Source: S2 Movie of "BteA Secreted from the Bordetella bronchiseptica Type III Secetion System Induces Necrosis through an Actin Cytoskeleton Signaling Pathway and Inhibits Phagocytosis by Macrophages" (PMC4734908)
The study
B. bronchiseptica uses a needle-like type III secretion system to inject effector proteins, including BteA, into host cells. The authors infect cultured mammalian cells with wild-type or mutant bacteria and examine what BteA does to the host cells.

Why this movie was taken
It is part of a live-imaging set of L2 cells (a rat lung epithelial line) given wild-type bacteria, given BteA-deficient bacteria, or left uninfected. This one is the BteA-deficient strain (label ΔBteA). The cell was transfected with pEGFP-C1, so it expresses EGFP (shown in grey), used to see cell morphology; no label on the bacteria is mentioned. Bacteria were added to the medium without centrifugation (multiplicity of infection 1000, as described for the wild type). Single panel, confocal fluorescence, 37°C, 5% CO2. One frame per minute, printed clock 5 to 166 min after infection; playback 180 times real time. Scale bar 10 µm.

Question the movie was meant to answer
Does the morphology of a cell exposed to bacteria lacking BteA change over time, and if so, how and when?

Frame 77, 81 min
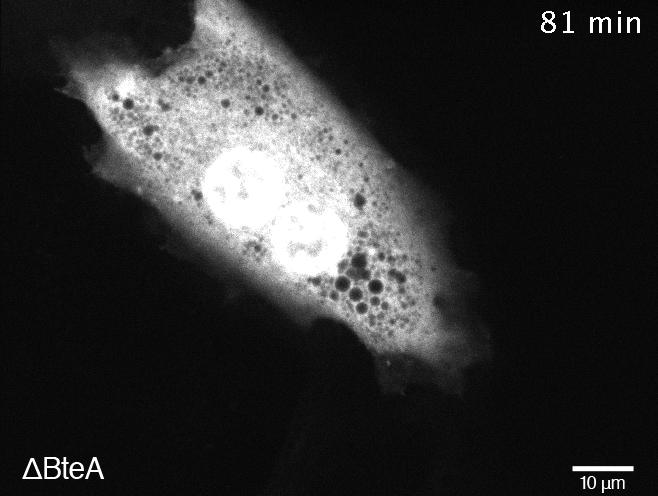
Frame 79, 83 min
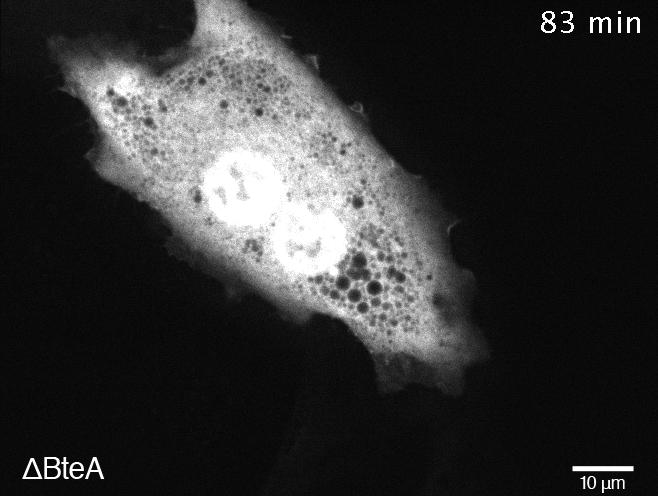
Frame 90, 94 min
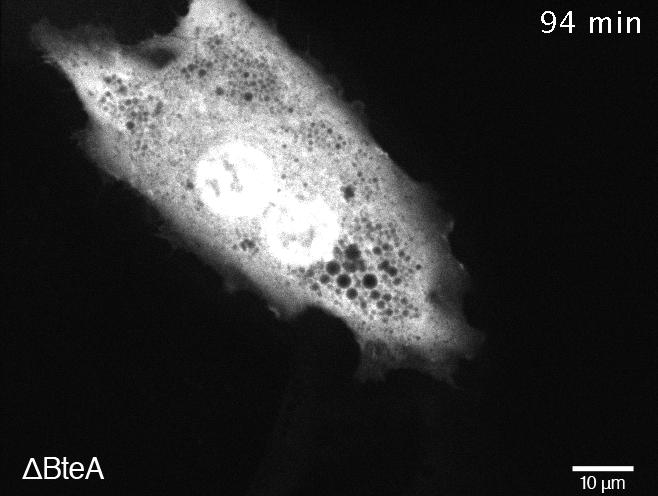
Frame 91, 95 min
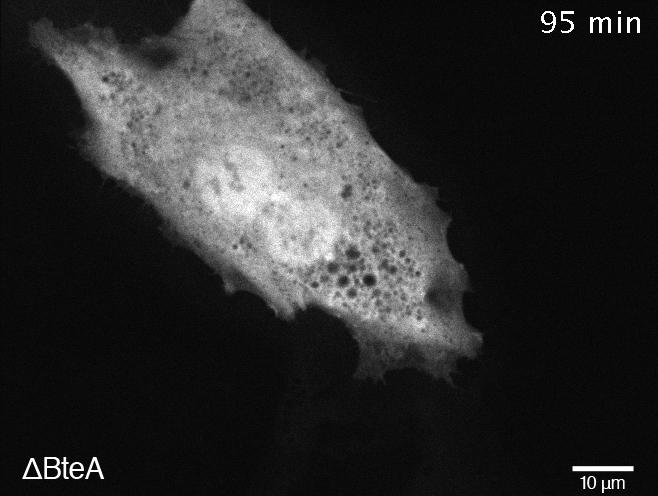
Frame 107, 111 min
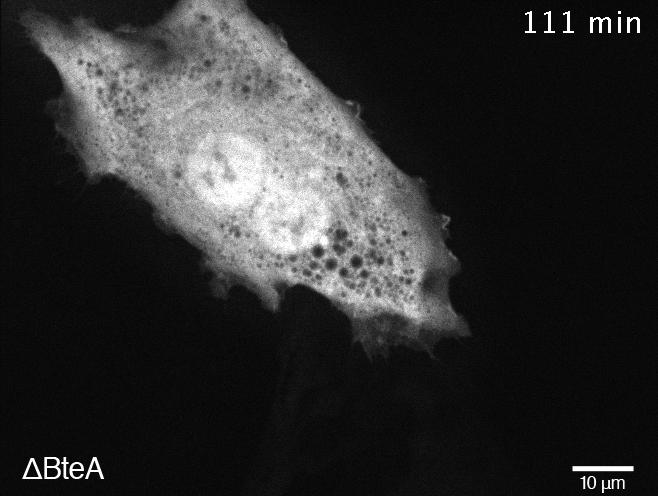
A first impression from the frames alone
An EGFP-poor patch packed with small compartments lies where the long flank later caves in. Seen: small EGFP-excluding compartments crowd into a darker patch from about 64-69 min. By 87-97 min it is a distinct dim area several µm across, and it persists through 106-143 min, even when fewer compartments are resolved. The dim zone then broadens to the adjacent long flank at about 143-153 min, and that margin draws inward into a deep arc. The notes record only the late dimming. Inference: the site of contraction may be set up long before the edge moves, by local thinning, by packed membrane or cytoskeleton excluding EGFP, or by a local actomyosin network. The patch may also simply overlie a raised part of the cell, or be unrelated to the later arc.

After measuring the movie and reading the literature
A dim cell patch beside a later indentation
In one cell, a dim, vesicle-rich spot about five micrometres wide lasts for more than half an hour on the side that later caves in, but the caving is first seen about ten micrometres further along that side and reaches the spot some twenty minutes later, so the spot does not mark where it begins.

Three limits come first: this is one cell with one patch and one arc; thickness, adhesion and myosin were not imaged; and the image border hides where the retraction truly starts.

A dim area about 5 µm wide does lie between the upper nucleus and the long flank. Small dark compartments crowd there from about frame 60, and it is distinct by frames 86-90. At that registered site, EGFP falls from 0.82 of the perinuclear level at frame 25 to 0.63-0.68 at frames 97-109, then partly recovers to 0.71-0.74 at frames 115-127. Brighter pixels between compartments are low too, so resolved vesicles are not the whole cause. A brightness and apparent focus change at frames 90-91 alters its look but does not create it.

The proposed link to contraction came out against the finding. I measured edge movement along the flank relative to its position at frames 110-125. Inward movement beyond 1 µm appears first at frame 128, 9-12 µm up-flank of the patch and at the image border. It reaches 5.8 µm away at frame 134, 2.8 µm at frame 144, and the edge beside the patch only at frame 148. That edge had first moved slightly outward, and further down-flank it moves outward. The patch therefore lies near the arc's lower corner, not at its visible start.

Some measurements favour the finder. In the nucleus frame the early patch lies near 90 degrees, where the edge moves inward about 10 µm, and retraction there starts only 7-13 degrees from the patch. The nuclei, however, move about 7 µm while the patch moves 1.3-2.4 µm, so that frame misplaces it. Other peripheral cytoplasm is equally still (2.1-2.3 µm), so stillness is not special.

Dim areas appear in three of three other movies by eye, and none shows a patch leading to a local arc. That absence is also by eye: my edge measurement failed there because dim lamella drops below threshold. Wild-type patches held position only to 2.5-5.1 µm, with larger excursions.

I read the patch, by inference, as thin or ventrally indented, vesicle-rich periphery, and the arc as an ordinary concave retraction arriving from above, like the concave actin arcs already described in other cells. Packed unresolved vesicles remain a fair rival. The paper says these cells did not change as wild-type-infected cells did; its Fig 1 shows the patch without comment. Interest is low.

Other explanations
(1) Patch sets up the contraction site. FOR: same flank; in the nucleus frame the patch at f91-103 lies near 90 degrees, where edge change is about -10 µm; dimming deepens during the arc. AGAINST: the edge beside it is among the last of the retracting points to move (f148 versus f128) and first moved slightly outward. Dimness of the band inside the edge at f97-108 does not predict later edge change over all angles (Spearman 0.008, 114 non-independent angles), a weak test because lamellae also count as dim and nuclei rotate. About 8%.
(2) Only packed vesicles excluding EGFP. FOR: crowding at f60-90. AGAINST: low between-vesicle signal; unresolved vesicles could still do this. About 17%.
(3) Focus or display artefact alone. AGAINST: visible before and after the step. About 5%.
(4) An object beneath the cell. Fits a still patch; bacteria unlabelled, cannot be tested. About 5%.

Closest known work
Nearest opened: PMC8391736 (passages), concave circular actin arcs along the contour of U2OS cells on patterns and in collagen gels, explained by line against surface tension with NM II. Same: inward arcs between anchored points. Different: actin and myosin imaged, patterned substrate, no cytosol-dim patch. Left as new: only one dim patch near the lower corner of one such arc. PMC4734908 (source, opened): same cell, patch visible, not described. Abstract only: PMC8942371 (high RhoA-GTP precedes retractions); PMC5490010 (actomyosin cable around transcellular tunnels). My 7 searches showed no title or abstract reporting a dim cytosolic patch that predicts flank retraction; that is a limited search.

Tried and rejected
Nucleus registration alone makes the patch seem to drift 6 µm because the nuclei move. Polar dimness-versus-edge correlation: none found, but confounded. Automatic patch counts merge vesicle clusters with diffuse areas and were not used. Tracker before about f50 sits on the edge. Four WT patches tracked f5-85 end 2.5-5.1 µm from their start with excursions up to about 6.7 µm, so my earlier 'within a few µm' was too strong. Edge loss in the other movies: the threshold follows gain and loses the dim right lamella of the uninfected cell (apparent depth 11.7 µm, where the images show the margin remaining), so no control rate is given. Large losses elsewhere on this cell (151 µm2, 5.9 µm deep, lower margin, f91-100 to f118-126) were not matched to dim patches.

